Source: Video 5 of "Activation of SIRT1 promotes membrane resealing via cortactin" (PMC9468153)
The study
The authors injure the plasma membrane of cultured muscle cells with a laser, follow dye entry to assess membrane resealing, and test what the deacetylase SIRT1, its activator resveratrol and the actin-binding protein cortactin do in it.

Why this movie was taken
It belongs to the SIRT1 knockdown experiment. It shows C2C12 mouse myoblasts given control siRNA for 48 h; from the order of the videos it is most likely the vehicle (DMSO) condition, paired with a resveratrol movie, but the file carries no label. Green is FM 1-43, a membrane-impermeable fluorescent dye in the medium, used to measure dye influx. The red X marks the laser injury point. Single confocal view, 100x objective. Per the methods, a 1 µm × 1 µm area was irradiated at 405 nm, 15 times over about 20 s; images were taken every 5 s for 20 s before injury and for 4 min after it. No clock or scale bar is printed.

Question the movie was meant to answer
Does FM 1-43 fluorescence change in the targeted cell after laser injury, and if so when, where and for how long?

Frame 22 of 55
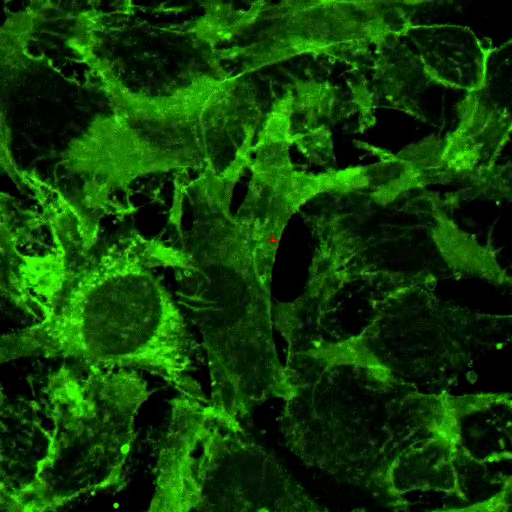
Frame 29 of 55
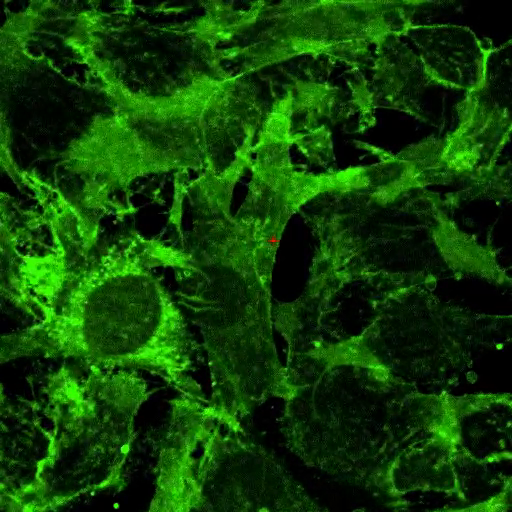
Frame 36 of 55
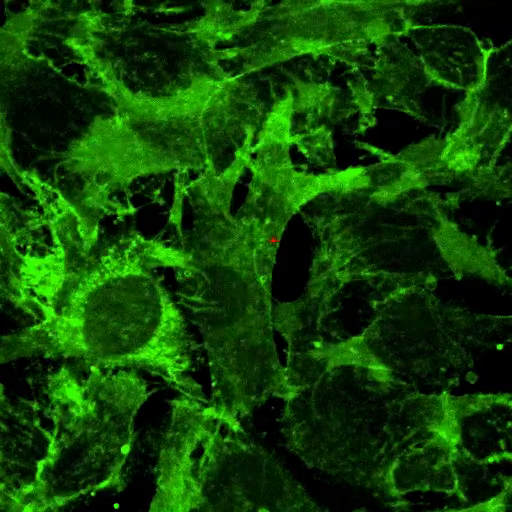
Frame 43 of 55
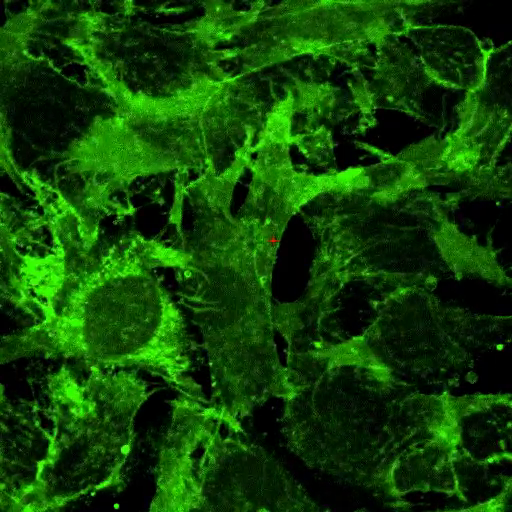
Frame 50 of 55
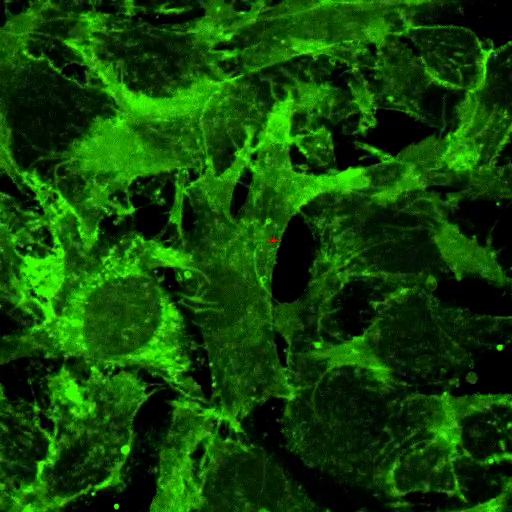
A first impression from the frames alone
A round, FM 1-43-rich body forms beside the wound, grows for minutes and becomes ring-like while the surrounding stain is level. Frames: no such body stands out in frames 1-5. A small bright spot emerges among the wound puncta, is distinct by about frame 29, is a compact bright body by frames 43-45, and looks rounded with a brighter rim from about frame 47 to the end. It keeps growing while the cytoplasm beside the wound has been nearly level since about frame 12, so it is not simply following bulk dye entry. Established knowledge: wounded cells can fuse vesicles into patches, endocytose damaged membrane, or externalise it as blebs or shed vesicles. Inference: it may be a late membrane-remodelling product (macropinosome, fused vesicle or retained bleb) that outlasts fast dye entry. A membrane fold would look alike.

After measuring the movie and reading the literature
Bright membrane spot condenses beside a laser wound
In one laser-wounded muscle cell, one faint streak of dye-stained membrane near the wound became a small bright oval spot over about three minutes; no ring was seen, and many spots also brightened away from the wound, so the wound may not be the cause.

The wound cannot be shown to cause this spot. There is no z-stack, washout, second marker or unwounded movie, and the counts do not favour the wound: 24 of 25 round growing spots in this movie lie more than 40 pixels from the laser mark, and 0 of 3 other usable movies clearly repeat it.

The spot itself is real, in one cell. About 20 pixels from the mark, on the side away from the nucleus, a faint streak becomes one compact bright spot. Its core rises from 112 to 217 between frames 16 and 55 while the surrounding ring stays at 89 to 90. The rise is continuous across the codec refresh, so compression does not explain it.

Two parts of the description hold weakly or not at all. The streak shortens from about 11 x 4 to 7 x 4 pixels while its amplitude more than doubles, so it mainly condenses and brightens, with modest later enlargement. No ring is seen, though my ring profiles also missed two rings visible by eye, so a small ring is not excluded. A ring-like body on the other side of the mark is already clear in frame 1. The report may have merged the two; that is inference.

Locally the spot stands out: 1 of 14 wound-field puncta gains strongly, 3 clearly fade, 1 is flat and 9 gain modestly. Against this, a faint ridge lay there before injury; the spot ranks fifth in the field for gain; and a body 94 pixels away starts ring-like and fills at least as fast. That meets part of the reader's own refutation test. The pre-existing lower body brightens too. Pooled over Videos 5 to 8, 5 growing spots lie near the marks against about 2 expected, a weak, post hoc excess (arithmetic on).

The paper plots only whole-cell dye; its Fig. 2b shows this field without resolving the spot. Figs 1 and 3-7 and six supplement pages were not opened. The same group reported in 2019 that vesicles under the wound aggregate and fuse into a large convex patch in this assay. Merging endocytic vesicles and late endocytosis near wounds are also known. Only one small example and its time course are left.

My best reading, at about 40%, is membrane gathering near the wound. Ordinary dye accumulation and a pre-existing fold together are at least as likely, so interest is low.

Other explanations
1. Ordinary FM 1-43 accumulation or endocytosis in any cell, wound incidental (about 30%). FOR: field mean rises 55 to 72. A round body at x 186, y 273, 94 px from the mark, starts ring-like by eye and fills, net core 24 to 114, fixed-level area 0 to 79 px, at least as fast as the target. The target ranks only fifth in the field for gain. AGAINST: some field sites are saturated edges or debris (x 499, y 345 brightens abruptly by frame 26); stain around the target is level.
2. Pre-existing fold or cell-overlap edge deforming or coming into focus (about 22%). FOR: pre-injury ridge at the site; lateral drift of 1.9 px makes focus drift plausible; the lower pre-existing body also brightens (net +19%, fixed-level area doubles); the target lies at a sharp boundary between bright and dim stain. AGAINST: the lower body's net brightness changes far less than the target's. No z-stack.
3. Macropinosome or retained bleb (about 7%). AGAINST: no rim seen, though the ring test is weak.
4. Compression artefact (about 1%): the rise is gradual and continuous across frames 30-31.

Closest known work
NEAREST: PMC6594621 (passages opened): same group, same C2C12 / FM1-43 / 405 nm assay. After injury, vesicles under the membrane aggregated, fused and formed a large convex patch in control cells; SIRT1 inhibition or knockdown impaired this. Same: gathering of stained membrane by the wound over 4-5 min. Differs: one small spot about 20 px from the mark, no convex patch. What is left as new is only that one example and its time course, with its cause untested.
PMC3776555 (passages opened): wounding triggers caveolar endocytosis, small vesicles merging into larger compartments over 30-180 s, including in C2C12 myotubes. Same: time scale. Differs: electron microscopy and tracers; internalisation is not shown here.
PMC11672324 (passages opened): clathrin-mediated compensatory endocytosis near the wound after resealing, endothelial cells. Same: late local event. Differs: many puncta, specific reporters.
PMC7565960 (passages opened): dysferlin vesicles disappear by fusing with the membrane after myoblast injury; opposite brightness course.
PMC10161044, PMC7725609, PMC6215411: search openings only.

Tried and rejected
- First took the lower ring-shaped body (x 262, y 278) as the object; rejected as newly formed because it is present from frame 1.
- Drift: 1.9 px down, 1.0 px sideways by frame 55; corrected before measuring.
- Codec refresh at frames 30-31 (frame difference 8.4) tested as a cause; rejected.
- Ring test: negative for the target, but related profiles missed two visible rings, so it is weak evidence.
- Field-wide search for round growing spots: finds the target, but also 24 others beyond 40 px.
- Automatic mark detection failed in Videos 1 and 2; wound sites placed by greatest early gain.
- Could not be run: z-position, washout, fluid-phase marker, unwounded control, transfer between puncta.
- Time is by nominal 5 s frames; no clock is printed. Call budget is exhausted, so no test was added at this check.

